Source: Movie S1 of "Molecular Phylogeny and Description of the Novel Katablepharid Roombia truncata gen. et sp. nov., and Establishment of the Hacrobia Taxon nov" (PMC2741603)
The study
The authors isolated a colourless, single-celled marine flagellate, a katablepharid, from intertidal sand in Nova Scotia. They grow it in culture with a diatom, Navicula sp., as food (bacteria are also present), and describe its form, behaviour and gene-based relationships.

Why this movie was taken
It is part of the description of feeding behaviour, here with diatom prey. Living, untreated cells were filmed by light microscopy (Zeiss Axioplan2, Canon XL H1s camcorder) and the footage was edited, so cuts are possible. There is one panel and no fluorescent marker; the colours are those of the transmitted-light image. R. truncata is oval to truncated ovate, flattened, 12–17 µm long and 9–14 µm wide, without visible evidence of a plastid. It has two flagella and rows of ejectisomes (conspicuous round bodies) on its ventral face. Navicula cells are pigmented and have a silica shell (frustule). No frame interval or playback speed is stated, and no clock or scale bar is seen in the frames checked.

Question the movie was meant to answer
How does R. truncata feed on Navicula, and what do the flagellate and the diatom each do during an encounter?

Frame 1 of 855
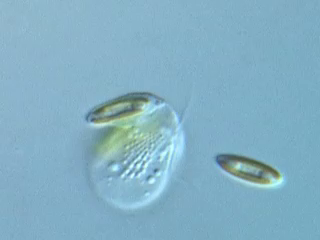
Roombia is a colourless predator, so it has to get its carbon from other cells, here the diatom Navicula. It has two flagella for moving and probably for sensing prey. On its ventral face are rows of ejectisomes, coiled-ribbon organelles that discharge when triggered in related protists. In other katablepharids, a microtubule-lined feeding apparatus opens at the anterior end. A diatom is a hard meal: here it is roughly two-thirds as long as its predator, and its silica frustule cannot be squeezed. The flagellate must either stretch to engulf it whole or open it and take the contents. The movie can show which, and whether the diatom resists or glides away.

At the start, the predator is already against a diatom, which lies along one end of the cell, with its golden-brown plastids and frustule outline still intact. One frame cannot show whether the diatom is held, partly enclosed or merely overlapping. The flagellate's ejectisomes remain in orderly ranks, so there is no sign of mass discharge, and at least one flagellum extends from its margin. A diffuse yellow-green mass beside the prey, in a cell with no evident plastid, is probably diatom material from an earlier meal, perhaps partly digested. A second, free Navicula lies nearby, also intact.

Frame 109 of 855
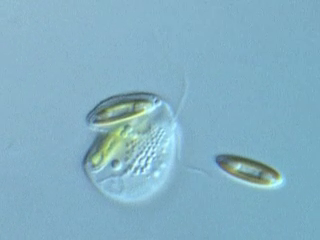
Roombia keeps its hold on the diatom without visibly advancing over it. The prey stays at the same end of the cell, its plastids intact, and does not glide free. A clear rim around the diatom now looks continuous with the predator's margin. This is probably a thin sheet of Roombia's cytoplasm stretched over the frustule, which would favour engulfment over puncture, though a tilted frustule could give a similar double outline.

The yellow-green material resolves into an elongated, sharp-edged body inside the flagellate, so the earlier "diffuse mass" was partly out of focus. It is probably a previously swallowed diatom or its plastids in a food vacuole. The ejectisomes and nearby granules change contrast as the focal plane shifts through the cell, so the newly visible posterior vesicle need not be new.

Both flagella are visible and shift position, so they remain active, but the cell does not swim off. The ejectisome rows persist without visible mass discharge, and the free Navicula stays put.

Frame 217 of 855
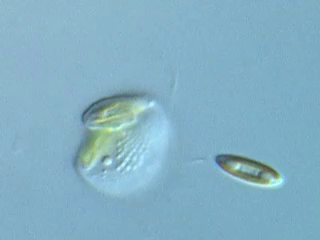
Roombia keeps its grip without visibly drawing the diatom deeper. The predator's body shifts sideways beneath the diatom, which moves less, while both stay joined at the same anterior corner. The attachment is therefore flexible but secure, as expected if pliable cytoplasm holds the rigid frustule. Late in the interval an irregular, angular boundary comes into view along the prey's inner side. A frustule edge should be smooth there, so this is probably soft predator cytoplasm or a food-vacuole wall around the prey, but it emerges with a change of focus, so when it formed is unknown and complete enclosure remains unproven.

The diatom's plastids look more irregular by the end, but this is not good evidence of digestion. Roombia's dark round granule turns bright and its posterior vesicle disappears at the same time, pointing to a change in focus or a slight roll. The held diatom's plastids are also paler than the free cell's, perhaps from pigment breakdown, although viewing angle could do the same.

One flagellum stays extended while the other moves in and out of view, its tip coming close to the free Navicula, which does not move. The ejectisome rows again persist.

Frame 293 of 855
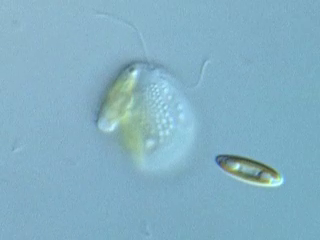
Roombia now turns with its catch, swinging the diatom and its own body round together. The turn starts slowly, then quickens before easing off. The free Navicula stays still, so this is the flagellate's own movement, probably driven by its flagella: one sweeps into a long curve from beside the held end of the diatom, and the other bends alongside the cell. The prey stays attached throughout, so the grip withstands turning.

The held diatom looks narrower and more ejectisomes come into view, suggesting that the pair also rolls. The diatom's far end juts out beyond a notch in the predator's margin, with a clear, blunt tip. Engulfment is therefore not obviously advancing, although a thin cytoplasmic sheet could still cover that end.

The yellow-green body keeps meeting the middle of the diatom as the pair turns. It could be an earlier meal pressed against the prey, but it might instead be contents drawn from this diatom, an alternative my earlier notes underweighted. No flow is visible to decide.

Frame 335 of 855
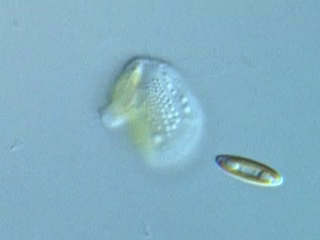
Roombia stops turning and drifts only slightly, while the boundary between predator and prey changes shape. The clear, blunt end I took for the diatom's tip lengthens gradually and swings outward, until by the end it juts from the notch at an angle to the pigmented body. A rigid frustule cannot bend like that, so the clear part and the pigmented part are probably not one straight shell. The likelier reading is a pliable lobe of Roombia's cytoplasm bulging around the prey's far end. An emptied frustule end is less likely: in the companion film of this species (Movie S2), spent shells leave the cell only after digestion, already colourless except for shrunken orange remnants, whereas this prey still holds much of its pigment. Focus is soft here, so neither reading is proven, and no contents are seen flowing across.

The pigmented material still meets the yellow-green body, whose size barely changes. The anterior flagellum keeps bending in and out of view, and the other appears only intermittently. More ejectisomes come into focus, still in orderly rows, so no mass discharge accompanies this change. The free Navicula remains motionless and intact.

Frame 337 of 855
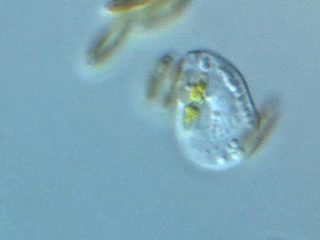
The film cuts here to a different scene, so the first encounter's outcome is not shown, and nothing that differs now can be read as a change in that cell. This Roombia, perhaps another individual or the same one at another time, sits among several Navicula. Pigmented diatom bodies lie against or overlap opposite sides of it, but they are out of its focal plane, so their number, contact and capture cannot be judged.

The flagellate's cytoplasm contains two compact yellow-green bodies, more sharply defined than the earlier one. Navicula typically has two plastids, so these may be the shrunken plastids of one diatom, probably in a food vacuole. No frustule is evident around them in this focal plane, but clear silica is hard to see inside a cell, so its absence here does not show that the contents were taken without the shell. In the companion film (Movie S2), this species expels nearly empty frustules after digestion, which makes a whole swallowed diatom the likelier source. Two separate, partly digested meals would look similar.

A row of refractile bodies follows one margin, probably ejectisomes seen from the side and still undischarged. Granules cluster posteriorly.

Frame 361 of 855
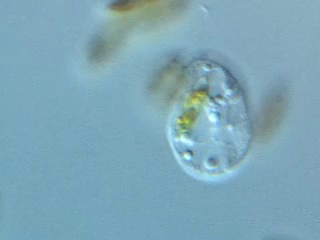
Roombia stays nearly in place with its meal inside. Early in the interval it turns by about 13 degrees, its posterior end swinging toward the side of the blurred anterior prey, and it drifts slightly posteriorly. The focal plane then moves to a different depth, so most of the apparent internal rearrangement is not cytoplasmic movement. The row of probable ejectisomes blurs out without visible discharge, and round refractile bodies sharpen at the posterior end, perhaps storage droplets or small vacuoles.

At this depth the two yellow-green bodies line up end to end, almost joined, with granular, mottled pigment and a pale tip at the posterior end. Together they are about as long as a small neighbouring Navicula. That fits the paired plastids of one diatom swallowed whole, though no clear frustule outline surrounds them here. The mottling may reflect digestion. A faint curved boundary beside them might be a large vacuole or the nucleus.

The diatom that overlapped the posterior margin now lies slightly apart, so it is probably not held. The one at the anterior side is too blurred to judge.

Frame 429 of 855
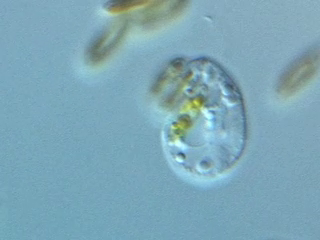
Roombia keeps diatom material tucked against its anterior side while another diatom gets away. The anterior prey begins to come into focus in a notch of the predator's margin, much like the first encounter, so contact is now likely. Two blurred plastid bands can be made out, but this focus cannot show whether they belong to one diatom or to two lying side by side. No pigment is seen crossing, so this may be an early hold. The notch was out of focus before, so I cannot say when it formed.

The diatom on the opposite side moves away almost exactly along its long axis, in bursts with a near-standstill between them, while other diatoms stay put. That is probably raphe gliding, by which pennate diatoms move over surfaces; other raphid diatoms also alternate glides with stops (PMC11962607). A flagellar current would be less likely to keep it so closely on its own axis.

The meal inside Roombia keeps its two granular clumps, with no clear sign of digestion. The posterior vesicle vanishes and returns with focus, so it gives no evidence of emptying.

Partway through, a second pale, oval cell quickly swims past, crowded with elongated pigmented bodies. It is probably another Roombia carrying more than one diatom.

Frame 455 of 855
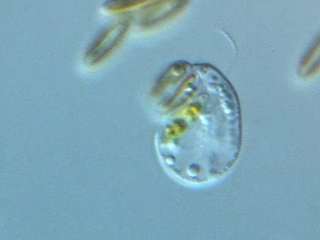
Roombia keeps its anterior side against the prey without visibly engulfing or emptying it, pivoting by about 7 degrees so that its posterior end swings toward the prey's side. The prey turns with it, which strengthens the case for contact.

With sharper focus, the prey resolves into two elongated bodies side by side. The inner one shows its own pair of thin plastid bands flanking a clear centre with a small refractile body, and a broader, blurred pigmented body lies outside it. Three or more bands do not fit one Navicula with two plastids, so I read these as two diatoms, possibly sisters still paired after division. The inner diatom overlaps the predator's body and lies directly alongside the two yellow-green clumps. Those clumps keep their size and spacing, so no transfer of pigment is visible, and whether they came from a cell like this remains open.

One flagellum holds a long arc ahead of the cell with only small changes in shape. It is probably steadying or sensing rather than driving rapid swimming. The departing diatom continues along its long axis, which supports gliding under its own power.

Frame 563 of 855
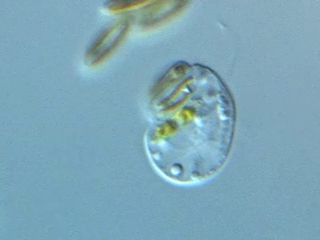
Roombia keeps its catch in place, and a focus sweep through the cell and back suggests it has taken in a diatom whole. At the deeper focus, the two yellow-green clumps lie inside a tapered, spindle-shaped body with a straight, crisp edge, the shape of a diatom. That favours an earlier prey swallowed with its shell and now being digested, though a stretched food vacuole could look similar.

The inner of the two neighbouring diatoms stays sharp, its paired plastid bands intact, while the outer one drifts in and out of focus. A thin clear rim around their free ends seems to join the predator's margin, so they may be partly or wholly enclosed; no pigment crosses.

Roombia pivots slightly without releasing them. Its second flagellum trails along the opposite margin, then bends away, while the adjacent ejectisome row remains undischarged. The departing diatom glides out of view.

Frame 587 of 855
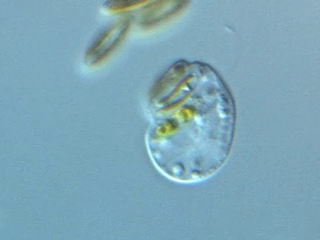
Roombia pauses with its prey aboard: engulfment, digestion and transfer of contents make no visible progress. With focus nearly steady, this is a better test than the earlier sweeps. Both diatoms stay seated in the anterior notch. The inner one keeps its paired plastid bands and the small refractile body between them, so its contents are not being visibly stirred or withdrawn. The two yellow-green clumps beside it also keep their size, spacing and mottling. Active suction should have shifted something here, so its absence weakly favours slow engulfment or simple holding, though the interval may be too short to show either.

The anterior flagellum is the main moving part. Its distal end flicks back and forth and briefly fades from view while the body barely moves, so it is probably probing the water or making a weak current rather than driving swimming. The posterior vesicle persists without emptying, and the ejectisome row remains undischarged.

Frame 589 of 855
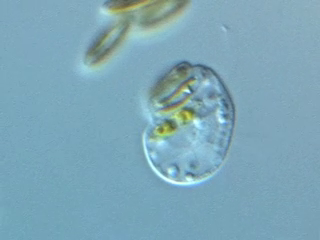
Roombia pivots slightly with its catch, by about 4 degrees, its posterior end swinging toward the prey's side while its anterior end shifts the other way. The diatom pair, the two yellow-green clumps and the posterior vesicle all turn with the predator and keep their relative positions, so this is whole-cell rotation rather than cytoplasmic streaming or engulfment. The free diatoms stay where they are, which rules out a shift of the whole field. The inner diatom's plastid bands turn with the rest, again fitting a secure hold or enclosure.

The anterior flagellum's visible stretch also changes position, so a flagellar stroke may have produced the turn, but most of its length is out of focus. The cell had been almost motionless just before, so this looks like the onset of a turn; with no stated frame interval its speed cannot be given. The ejectisome row remains undischarged.

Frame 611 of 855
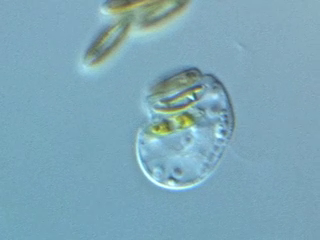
Roombia keeps turning with its catch in the same direction, by about 15 degrees more in small uneven steps, one of the clearest about midway. The posterior end swings toward the prey's side, while both diatoms and the two yellow-green clumps rotate as one unit and the free diatoms stay put. The prey show no gliding or slippage within this hold.

A flagellum comes into view as a fine thread bowing away from the margin opposite the prey. Its stroke could drive the turn, but this cannot be tested while much of it is out of focus. The focal plane also moves, sharpening the ejectisome row, still undischarged. A round body in mid-cell emerges with this shift, so it is probably not new; it could be a vacuole or the nucleolus.

The clumps again lie within a tapered outline, supporting a diatom swallowed whole or a fitted food vacuole. The outer diatom's pale tip protrudes at the notch, so complete enclosure remains unproven, and no pigment is seen crossing.

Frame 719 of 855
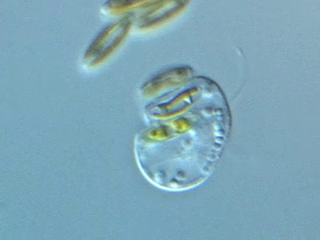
Roombia holds still for most of this interval, then its two diatoms begin to separate. Late on, the outer Navicula shifts away from the inner one and a clear gap opens between them. The inner diatom, its plastid bands intact, stays with the predator and the two yellow-green clumps as the whole cell moves slightly. My earlier idea that both might be enclosed now looks wrong for the outer one, which is probably just lying against its neighbour or loosely stuck to it. A fine boundary runs along the newly exposed side of the inner diatom. It could be Roombia's cytoplasm wrapped around that cell, which would favour engulfment of prey whole, or simply its own frustule edge. The outer diatom itself moves farther than the predator, and relative to it moves broadside, across its own long axis. That is not how raphe gliding works, and the predator is not yet leaving it behind; it is more likely being pushed off or rocking free.

Both flagella are now traceable toward the margin bearing the undischarged ejectisome row, opposite the prey, so my label "anterior" for the prey notch is uncertain. They hold open curves with little beating, in keeping with the mostly stationary cell.

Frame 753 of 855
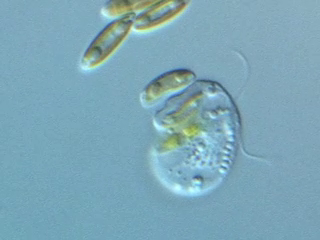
Roombia draws away from the outer Navicula while carrying the inner one with it, so only the inner diatom is securely held. The outer diatom follows for about a third of the predator's shift, in the same direction, while the other free diatoms stay put, and the gap widens most clearly late in the interval. It is therefore being lightly dragged and then outpaced rather than gliding off; its near end, still close to Roombia's margin, may be loosely stuck, or displaced water may carry it.

The boundary over the inner diatom becomes wavy and runs into a rounded lip at the notch. A rigid frustule edge should stay smooth, so this is probably pliable cytoplasm wrapped around the prey, strengthening the case for whole-cell engulfment. Its plastid bands and the two yellow-green clumps only blur as focus moves, with no pigment transfer visible.

The same focus shift reveals a field of small refractile bodies in mid-cell, perhaps small ejectisomes or granules near the surface. The large ejectisome row stays undischarged. One flagellum keeps its open arc, while the other follows the margin and bends outward; neither shows a strong stroke that clearly explains the shift.

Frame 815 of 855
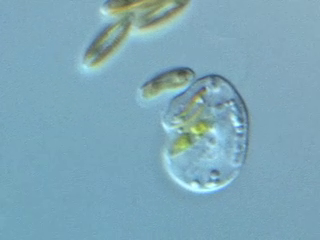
Roombia stays nearly still with the inner diatom aboard for about the first half, then turns back by roughly 8 degrees, its posterior end now swinging away from the prey's side, and shifts away from the outer Navicula. The outer diatom makes smaller excursions in step with the predator's while the free diatoms stay put, so its near end is probably still touching Roombia's margin or carried by the water beside it. The predator moves farther overall, so any link is loose.

As focus moves to another depth, the inner diatom's two plastid bands sharpen together with the predator's outline. A colourless strip separates the outer band from that margin. Diatom plastids usually lie close against the frustule, so this strip is probably Roombia's cytoplasm, which strengthens the case that the prey is enclosed rather than lying on top. The bands remain long and separate, suggesting a recent meal.

The two yellow-green clumps share a straight, tapered edge, consistent with a stiff frustule around an older, partly digested meal, though a taut vacuole remains possible. The small refractile bodies fade with focus, so they probably lie near the cell surface. The blurred ejectisome row shows no visible discharge.

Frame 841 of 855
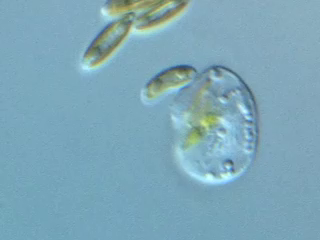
Roombia shifts and turns slightly with its flagella active, and the outer Navicula moves with it. Early on, predator and outer diatom move together in one direction and then back, while the other free diatoms stay put. This is the clearest sign yet that the outer diatom's near end touches or lightly sticks to Roombia's margin, although water displaced by the cell could also drag it. Roombia then moves farther than the diatom, so any link is loose.

The inner diatom and the two yellow-green clumps travel with the predator throughout, which again fits enclosure. The inner plastid bands fade as ejectisomes and granules on the other side sharpen, so this is a focus change rather than digestion. No pigment visibly passes between the bands and the clumps.

A flagellum shows as an arc ahead of the cell, and later a thread extends beside the ejectisome margin. Their strokes may drive the shift. The ejectisome row remains undischarged.

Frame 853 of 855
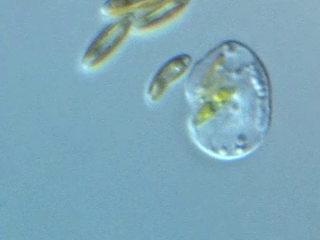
Roombia moves off with its inner diatom aboard, slowly at first and faster toward the end, and slides past the outer Navicula. The outer diatom swings round almost in place. Its near end stays against the predator's margin for most of the interval, carried forward with it and eased outward as the broader part of the cell comes alongside, while its far end turns toward the predator; the other free diatoms stay put. That suggests contact at the near end, by light sticking, friction or pushing, or drag by displaced water, rather than raphe gliding. A narrow gap shows by the end.

A flagellum extends beside the ejectisome margin and angles rearward as the cell speeds up, so its stroke may help drive the advance.

The inner plastid bands and the two yellow-green clumps keep their arrangement as the whole cell travels, further supporting enclosure. Both sharpen as the mid-cell granules fade, a focus change rather than digestion. No pigment transfer or ejectisome discharge is visible. Engulfment of whole prey remains the better reading, but its start and completion were not shown.

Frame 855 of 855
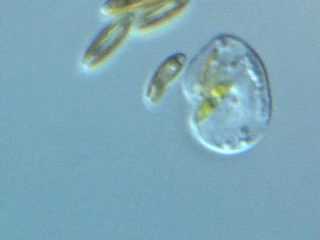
Roombia keeps advancing with its inner diatom aboard, its leading end swinging slightly toward the outer Navicula. As the predator's margin moves that way, the diatom's near end shifts away by a similar amount, while its far end moves much less and the other free diatoms not at all. This looks like a push, by direct contact or displaced water, and the narrow gap roughly persists. Neither flagellum can be traced, so the driving stroke is unseen, though flagellar thrust remains likely.

The inner plastid bands and yellow-green clumps travel together with their spacing almost unchanged, again fitting prey enclosed within the cell. Pigment does not visibly cross between them, and the ejectisome row remains undischarged.

The film ends with Roombia carrying apparent prey at two stages, probably a recent meal and an older one. That favours whole-cell engulfment, but capture, complete enclosure and digestion were never directly shown.

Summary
Roombia has no evident plastid and lives on other cells, here holding and carrying Navicula with a pliable body. In the first scene (frames 1–335), a cell that already contained pigmented material kept a diatom at its margin, with an irregular soft boundary along the prey's inner side by 217. It turned with the diatom attached (about 217–293). A clear end beside the prey then lengthened and swung outward (293–335), probably predator cytoplasm and less likely an emptied frustule. A cut at frame 337 hides the outcome. The second scene shows a Roombia, possibly another individual, with two compact pigment clumps inside and prey in a notch of its margin that resolves into two diatoms by 455. Another diatom moved away along its own axis in bursts, probably gliding, and a second fed cell swam past (about 393–405). The predator turned slowly with its catch, held still, then turned back. From about 703 the outer diatom moved off broadside, while the inner one stayed under a wavy boundary (753), probably cytoplasm. The outer diatom was partly dragged by the predator's movements (737–841). Roombia finally moved off carrying the inner diatom and the clumps together (841–855). The flagella stayed active, and no ejectisome discharge was visible. With no stated frame interval, real durations are unknown.

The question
The movie answers this partly. Roombia very probably engulfs diatoms whole: the inner diatom lies within a soft boundary (753), a colourless strip separates it from the predator's margin (815), and it travels with the cell (853–855). The older clumps lie in a tapered, diatom-like outline (about 505–563, 611). The companion film (Movie S2) supports this strongly: cells push nearly empty, ribbed frustules with shrunken orange remnants out through their margin, so whole shells must have been taken in. That makes extraction of contents from outside unlikely, although this movie alone does not exclude it; no pigment transfer was seen. During encounters Roombia holds, pivots and carries its prey. Held diatoms show no visible struggle, and nearby diatoms mostly stay put, though one glided off (337 to about 489). First contact, capture, the start and completion of engulfment, and digestion were not shown.

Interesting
1. In both scenes one end of the prey sits near the cell's apex and the prey lies along the margin opposite the flagella (1, 293, 563, 753). Roombia may have a fixed ingestion site there, although the notch could simply be the body deforming around stiff prey. In the first cell of Movie S2 a spent frustule leaves through the margin opposite the large ejectisomes, so entry and exit could share a region. Confidence is moderate. Filming many captures from first contact, then electron microscopy of cells fixed mid-feeding, would test this.

2. Inside one cell, the inner diatom keeps long brown bands while the clumps are compact and yellow-green (563, 855), and the expelled frustules of Movie S2 hold only small orange remnants. This could be a digestion series: loss of fucoxanthin and plastid collapse, then carotenoid-rich residue left when the chlorophyll has gone. I am fairly confident that the meals differ in stage, but less so about the pigments. Microspectroscopy of single food vacuoles, with timed feeding and an acidity dye, would test it.

3. The ejectisome rows stay intact while prey are held (1, 753). Ejectisomes may serve defence rather than feeding, or may have fired before filming; a few discharges could be missed. Confidence is low. High-speed imaging at first contact, and of cells provoked mechanically or by predators, would separate these.

